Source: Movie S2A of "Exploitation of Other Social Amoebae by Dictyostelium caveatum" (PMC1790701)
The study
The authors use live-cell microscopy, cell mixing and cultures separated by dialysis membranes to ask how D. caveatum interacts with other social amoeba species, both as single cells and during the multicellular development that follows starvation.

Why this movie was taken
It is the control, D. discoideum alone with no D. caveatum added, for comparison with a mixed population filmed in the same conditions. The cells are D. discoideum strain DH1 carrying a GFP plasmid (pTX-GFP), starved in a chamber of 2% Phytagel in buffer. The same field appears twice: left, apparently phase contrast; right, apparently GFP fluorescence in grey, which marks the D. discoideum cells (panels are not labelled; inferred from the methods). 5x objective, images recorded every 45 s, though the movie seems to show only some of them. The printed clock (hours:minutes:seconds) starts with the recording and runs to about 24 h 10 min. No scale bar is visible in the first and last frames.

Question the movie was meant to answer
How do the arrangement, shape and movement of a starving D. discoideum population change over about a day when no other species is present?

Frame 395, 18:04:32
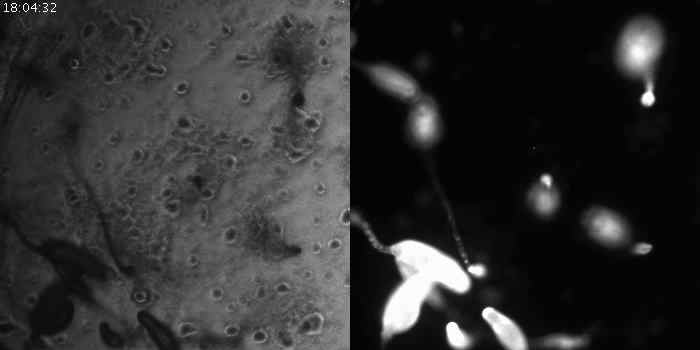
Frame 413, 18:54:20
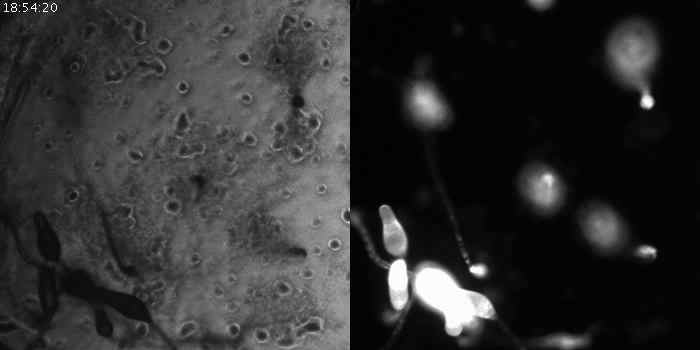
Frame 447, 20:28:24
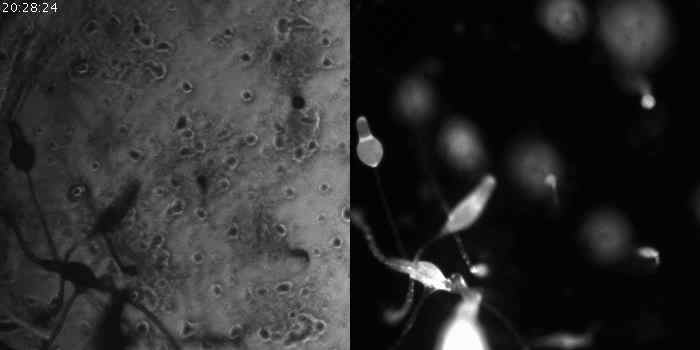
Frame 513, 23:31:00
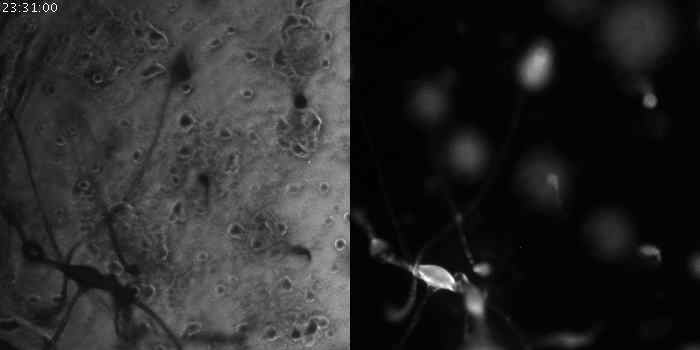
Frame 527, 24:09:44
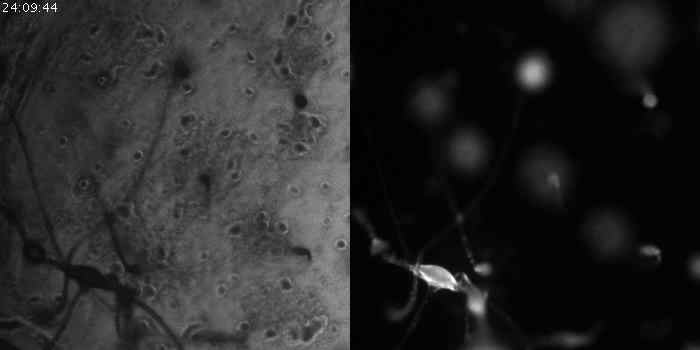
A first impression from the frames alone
A small cell packet leaves the spindle, moves along an old stalk, then stops and rounds into a knot. Seen: a swelling separates from the spindle at about 20:35-21:10 and moves outward along the thread by about its own length until about 22:25. The thread thins behind it, and the packet then becomes a compact knot that stays to the end. Inference: cells left behind at a stalk junction still move as a group, using a finished stalk as a track. They could be a delayed attempt at culmination, rearguard cells, or cells that missed the spore mass. Passive beading of a wet cell film along a fibre by surface tension could also give a moving swelling that rounds up.

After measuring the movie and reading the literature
Leftover cell clump creeps along an old stalk
In one slime-mould movie, one small clump of cells left where several stalks meet moved about 0.12 mm along an old stalk-like thread over roughly two hours, then stopped and balled up; whether the cells crawled or the clump slid passively was not tested.

First the limits: this is one packet on one of four threads measured, in one movie. The tests that would separate crawling from sliding (inhibitors, dead cells, reporters, thread tilt) cannot be run here, and the comparable control, S3A, does not repeat it (0 of 3 left-behind pieces travel).

About 19 hours into starvation, several fruiting bodies rise from one crowded spot at the left of the field, leaving a bright spindle of cells where their stalks meet. As the second riser departs, a small cap of cells stays at the spindle's north-west end, beside an older beaded thread. That cap becomes the packet, so the event starts earlier than stated.

The motion is real. A kymograph along the thread shows a slanted band in GFP, matched in phase contrast. The front travels from 18.5 to 49.5 px between frames 440 and 484, about 125 um at roughly 4 um/px, a scale estimated from Figure 2A. The rear stays joined to the spindle until about frame 460, then follows. The front moves at 0.40 px/frame before release and 0.93 after. After release the packet's signal stays within about 5% until frame 490. Beads on the same thread stay within 1 px, and drift of 1 to 3.4 px is far too small. The apparent thinning behind is matched by equal or greater dimming ahead, so it is mainly fading.

The stop is abrupt. At frames 484-487 the packet rounds up and its peak brightens by about half, with only a brief 10% rise in total signal.

What moved it is untested. I lean to living cells moving together (about 0.5): long one-way travel, front-first advance, movement away from the larger mass, and a speed two to four times below nearby culminants. A passive slide is close behind (about 0.36). The snap into a ball suits a wet mass, weak outward streaks on the hook stalk appear as the packet forms, and spore masses slip down stalks in DIF-less mutants. Extrusion from the dimming spindle may feed the early phase, but the packet speeds up after detaching.

The D. caveatum mixtures were only coarsely sampled. The source paper uses this movie for rotation and slug formation; Figure 2A stops at 14:00, and Table S1 is unrelated. Leftover cells and regulating fragments are known (PMC4627915, PMC2726288). What is left is one tracked packet on an old thread: a single curiosity, a new case of a known kind.

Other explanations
(1) Passive slide or flow of a cohesive wet mass by gravity, capillarity or tension. For: abrupt rounding at the stop looks like a liquid or sheath snapping into a drop; spore masses slip down stalks in DIF-less mutants (PMC2726288); thread tilt is unknown and its far end is out of focus; hook-stalk streaks. Against: the thread's own beads do not move, the front speeds up rather than decays, it leaves the larger mass. About 0.36. (2) Mass pushed out of the spindle as it shrinks. For: spindle signal falls from 238,000 to 174,000 between frames 433 and 458 while the packet gains. Against: clipping, fading and departing glare can make most of that fall, and the packet continues and speeds up after detaching at about frame 460. About 0.12 as the sole cause; it may feed the early phase. (3) Focus, tilt or drift of a static bulge. Against: same band in GFP and phase, static beads beside it, a clear gap opening behind. About 0.02. (4) A delayed mini-culmination ending in a tiny spore head: a sub-case of crawling. For: final bright apex and compact knot. Against: no stalk or lift seen. Not established.

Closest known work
Nearest: PMC2726288 (opened). In DIF-less mutants slugs break up, an immobile rear piece forms a new tip and fruits on the spot, and spore masses slip down stalks. Same: detached fragments stay organised, and a mass can shift on a stalk. Differs: mutants; fragments stay put or masses slip. PMC4627915 (opened): cells left behind in slug trails survive, citing Bonner 1953, Sternfeld 1992 and Kuzdzal-Fick 2007 (not opened). Same: leftover cells. Differs: during slug migration, no group travel on a stalk. PMC2890595 (opened, keyword passages): nothing matching. What is left as new: one tracked residual packet travelling along an existing thread in a GFP-carrying DH1 control. Eight searches found no such track, but they match titles and abstracts only, and the older rearguard-cell and whorl literature is largely out of reach.

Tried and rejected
Stage drift and focus change (registration, static beads, phase channel): rejected. Compression or spliced-frame jump: rejected, since motion is gradual over about 45 frames. Thread thinning as a trace left by the packet: rejected as mostly general fading. Measuring packet signal with a moving rear limit gave a false jump from 7,000 to 19,000 at frame 460 because the limit moved into the bright spindle edge; a fixed window was used instead. Repeat in S3A: not found. Not possible here: inhibitor, dead-cell or reporter tests, thread tilt, single-cell tracking.

